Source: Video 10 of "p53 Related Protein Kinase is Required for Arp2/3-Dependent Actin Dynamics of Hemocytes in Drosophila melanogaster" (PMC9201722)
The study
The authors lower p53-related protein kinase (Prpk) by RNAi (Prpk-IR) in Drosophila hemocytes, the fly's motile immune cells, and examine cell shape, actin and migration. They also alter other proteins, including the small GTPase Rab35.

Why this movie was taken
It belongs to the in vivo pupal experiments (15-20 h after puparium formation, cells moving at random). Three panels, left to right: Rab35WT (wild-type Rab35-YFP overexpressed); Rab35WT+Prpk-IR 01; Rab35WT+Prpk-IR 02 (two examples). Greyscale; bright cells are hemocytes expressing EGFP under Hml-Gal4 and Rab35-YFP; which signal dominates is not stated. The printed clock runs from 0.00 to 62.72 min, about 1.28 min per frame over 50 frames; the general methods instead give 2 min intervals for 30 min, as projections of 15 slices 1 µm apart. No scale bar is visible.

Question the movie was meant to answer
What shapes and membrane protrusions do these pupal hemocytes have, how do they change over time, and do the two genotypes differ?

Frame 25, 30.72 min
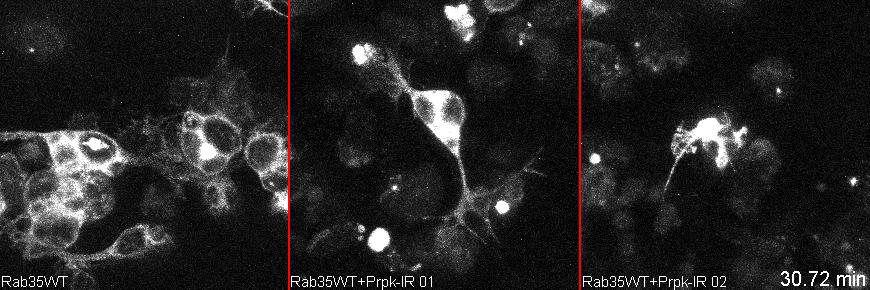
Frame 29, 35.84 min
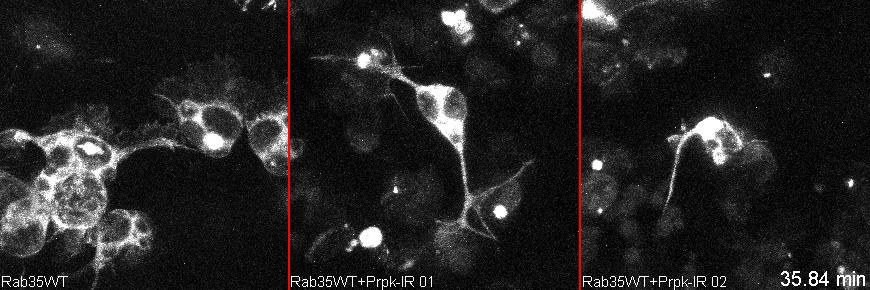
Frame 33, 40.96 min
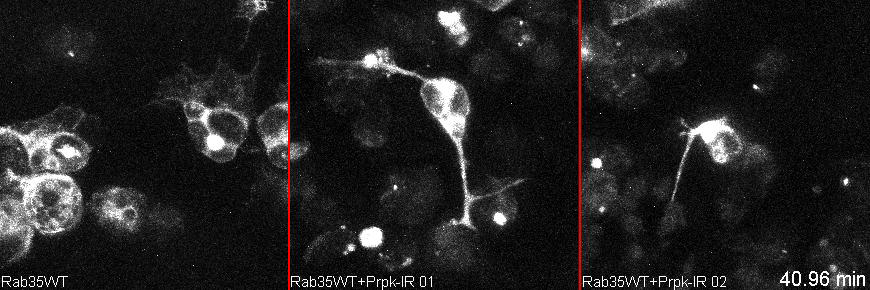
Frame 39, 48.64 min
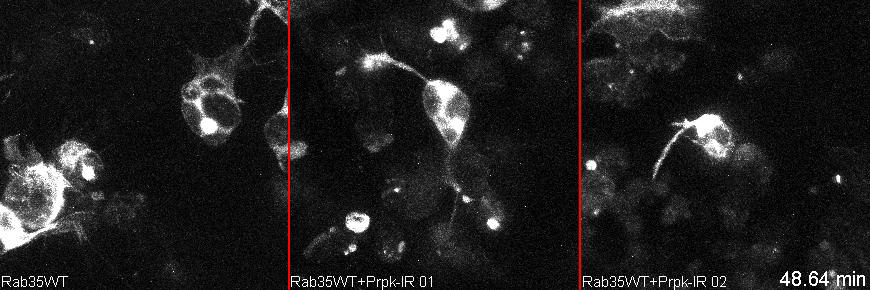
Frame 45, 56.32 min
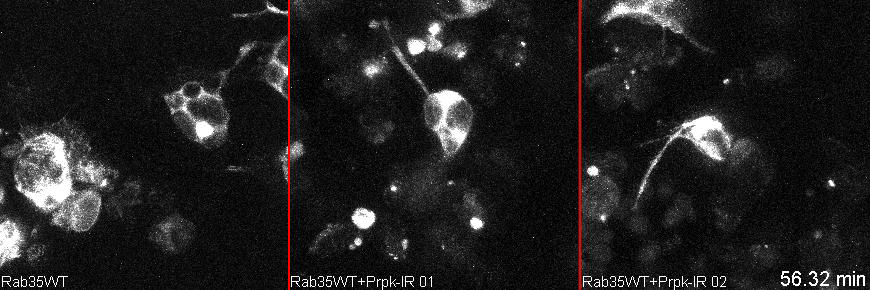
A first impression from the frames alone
A third, overlooked Prpk-IR cell carries a broad sheet and a long whisker. Seen: from about 31 min a large bright cell comes into view at the field edge. By 46-56 min it shows a wide, fringed, banded sheet, with a fine process tapering out over the dim tissue (longest about 51-55 min). My notes described only the two central Prpk-IR cells and called their sheets smaller or shorter-lived. Inference: if this is a hemocyte, broad lasting lamellae are possible in this genotype, and the spiky or one-armed look belongs to particular cells or surroundings rather than to Prpk loss. It is cut off by the field edge and its identity is unproven.

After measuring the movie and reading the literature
An unremarked Prpk-knockdown cell also makes a sheet
At the edge of one panel, a bright cell in a fly with lowered Prpk and extra Rab35 spreads a thin fringed sheet for roughly 10-15 minutes and then a fine whisker, and one of the two featured cells also makes sheets, so sheets are possible in this genotype, as the paper's own figure already shows.

What could not be tested comes first: the files give no second channel, no per-cell Prpk level and no uncropped field, so hemocyte identity and cause are inferred.

Hemocytes explore with broad actin-rich sheets and thin spikes. The paper argues that Prpk supports sheets, and that pupal hemocytes with Prpk lowered and Rab35 raised mainly make spikes. The first reader noticed a third cell, at the field edge, that seems to break this rule.

The cell is there. A saturated object enters at frame 23-24, about 28-29 min. A bright lobe leaves by the left edge; from frame 32-33 a dim, ridged, fringed veil comes down from the top over globular tissue. The veil peaks at about 2,050 pixels at frame 39 and halves by frame 43-45. A box beside it held some drifting signal in frames 16-26 but reads 0-9 pixels from frame 27 on, while the veil grows. A thin process follows, longest at frames 42-44, though a simpler tracker put it at 41. The sheet is broad for about 10-15 min; afterwards a bright wedge with haze remains, so 'lasting' is too strong. Whether the two lobes are one cell is likely but unproved. The whisker points to a bright dot, but the dot was already drifting and the ridge fades before it in frames 43-44.

Is it special? Of three bright cells in the two knockdown panels, two showed sheets: this one and Prpk-IR 01, which did so in three episodes. The central cell of Prpk-IR 02 gave no clear one. The same-genotype wide-field movie shows fans or veils in three places by eye, out of an uncounted number of cells. I identified none in the Arpc4 movie, but its reporter differs. So sheets are possible in this genotype; how often is unknown.

The wider inference, that spikes belong to particular cells or surroundings rather than to Prpk loss, is not supported. Prpk-IR 01 alternates between both forms, the whole genotype also carries extra Rab35, and no sheet lifetimes exist for either genotype. Escape from knockdown remains possible. Panels 2 and 3 matched nothing in Video9, although panel 1 matched Video8 at 0.99.

The paper goes most of the way: it writes 'mainly form filopodia' and 'do not properly form lamellipodia', and Figure S7 outlines a lamellipodium in a Prpk-IR plus Rab35 cell; the edge cell is visible there at 37 min, unmarked. Lamellipodial reduction in pupal macrophages is known for CK1alpha loss. What remains is one more cell and a caution to measure sheet lifetimes.

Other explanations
1. Cell that escaped knockdown: ~20% as cause of the sheet (can hold together with hemocyte identity). For: RNAi is rarely complete. Against: Prpk-IR 01 also makes sheets, so escape would have to be common. Untested.
2. Not a hemocyte (debris, fat-body or muscle fragment): ~10%. For: clipped, dim globules around. Against: fringed advancing edge, arm, retracting whisker. No second channel.
3. Projection or focus artefact: ~8% for the sheet as such; depth drift may explain part of the brightness rise and the later haze, and the control box itself held transient out-of-focus signal in f16-26. Against: sharp ridges in f33-43, control box 0-9 px from f27.
4. Rim of a dim globular cell: explains part of the dim area, not the new fringe at f33-42.
5. Whisker captures and tows the dot: <5%; the dot moved before any contact and the ridge fades before the dot in f43-44.

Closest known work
Nearest: PMC9201722 (source, opened): same genotype, outlines one lamellipodium in a Prpk-IR+Rab35 cell. Left as new: only that this second, edge cell does it too, and that cell 01 has further unmarked sheet episodes.
PMC8714073 (opened, passages): CK1alpha loss in pupal macrophages gives stellate cells, reduced lamellipodia and an allelic series of defects. Same: graded loss in pupal hemocytes; differs: other kinase, WAVE stability, no Rab35.
PMC3744071 (opened, passages): pupal hemocytes have filopodium- and lamellipodium-like structures, trailing edges and multiple long extensions. Same: sheet plus whisker as normal repertoire; differs: integrin loss.
PMC12393715 (opened, passages): pupal hemocytes differ from one another in speed; no sheet study.
Sander et al. 2013 (pupal macrophages): cited by the source, not opened.

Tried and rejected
Template matching of panels 2 and 3 to Video9: no match (<=0.52 and <=0.67 at native scale), while panel 1 matched Video8 at 0.99, so the method works; only every second Video9 frame and three panel frames were tried. Fixed-threshold whisker tracker lost the faint f42-44 tip; replaced by a local ridge test with a wandering window, so its SD values are rough. Towing of the dot: rejected. Fixed-box sheet areas as a genotype test: rejected, since Rab35WT box stays 2032-5360 px but holds neighbours, and the Prpk-IR 01 lower box never falls below 1188 px because of tissue. Video6 and Video7 as strict negatives: limited by blur and absence of Rab35-YFP. No more calls were available for a further test.

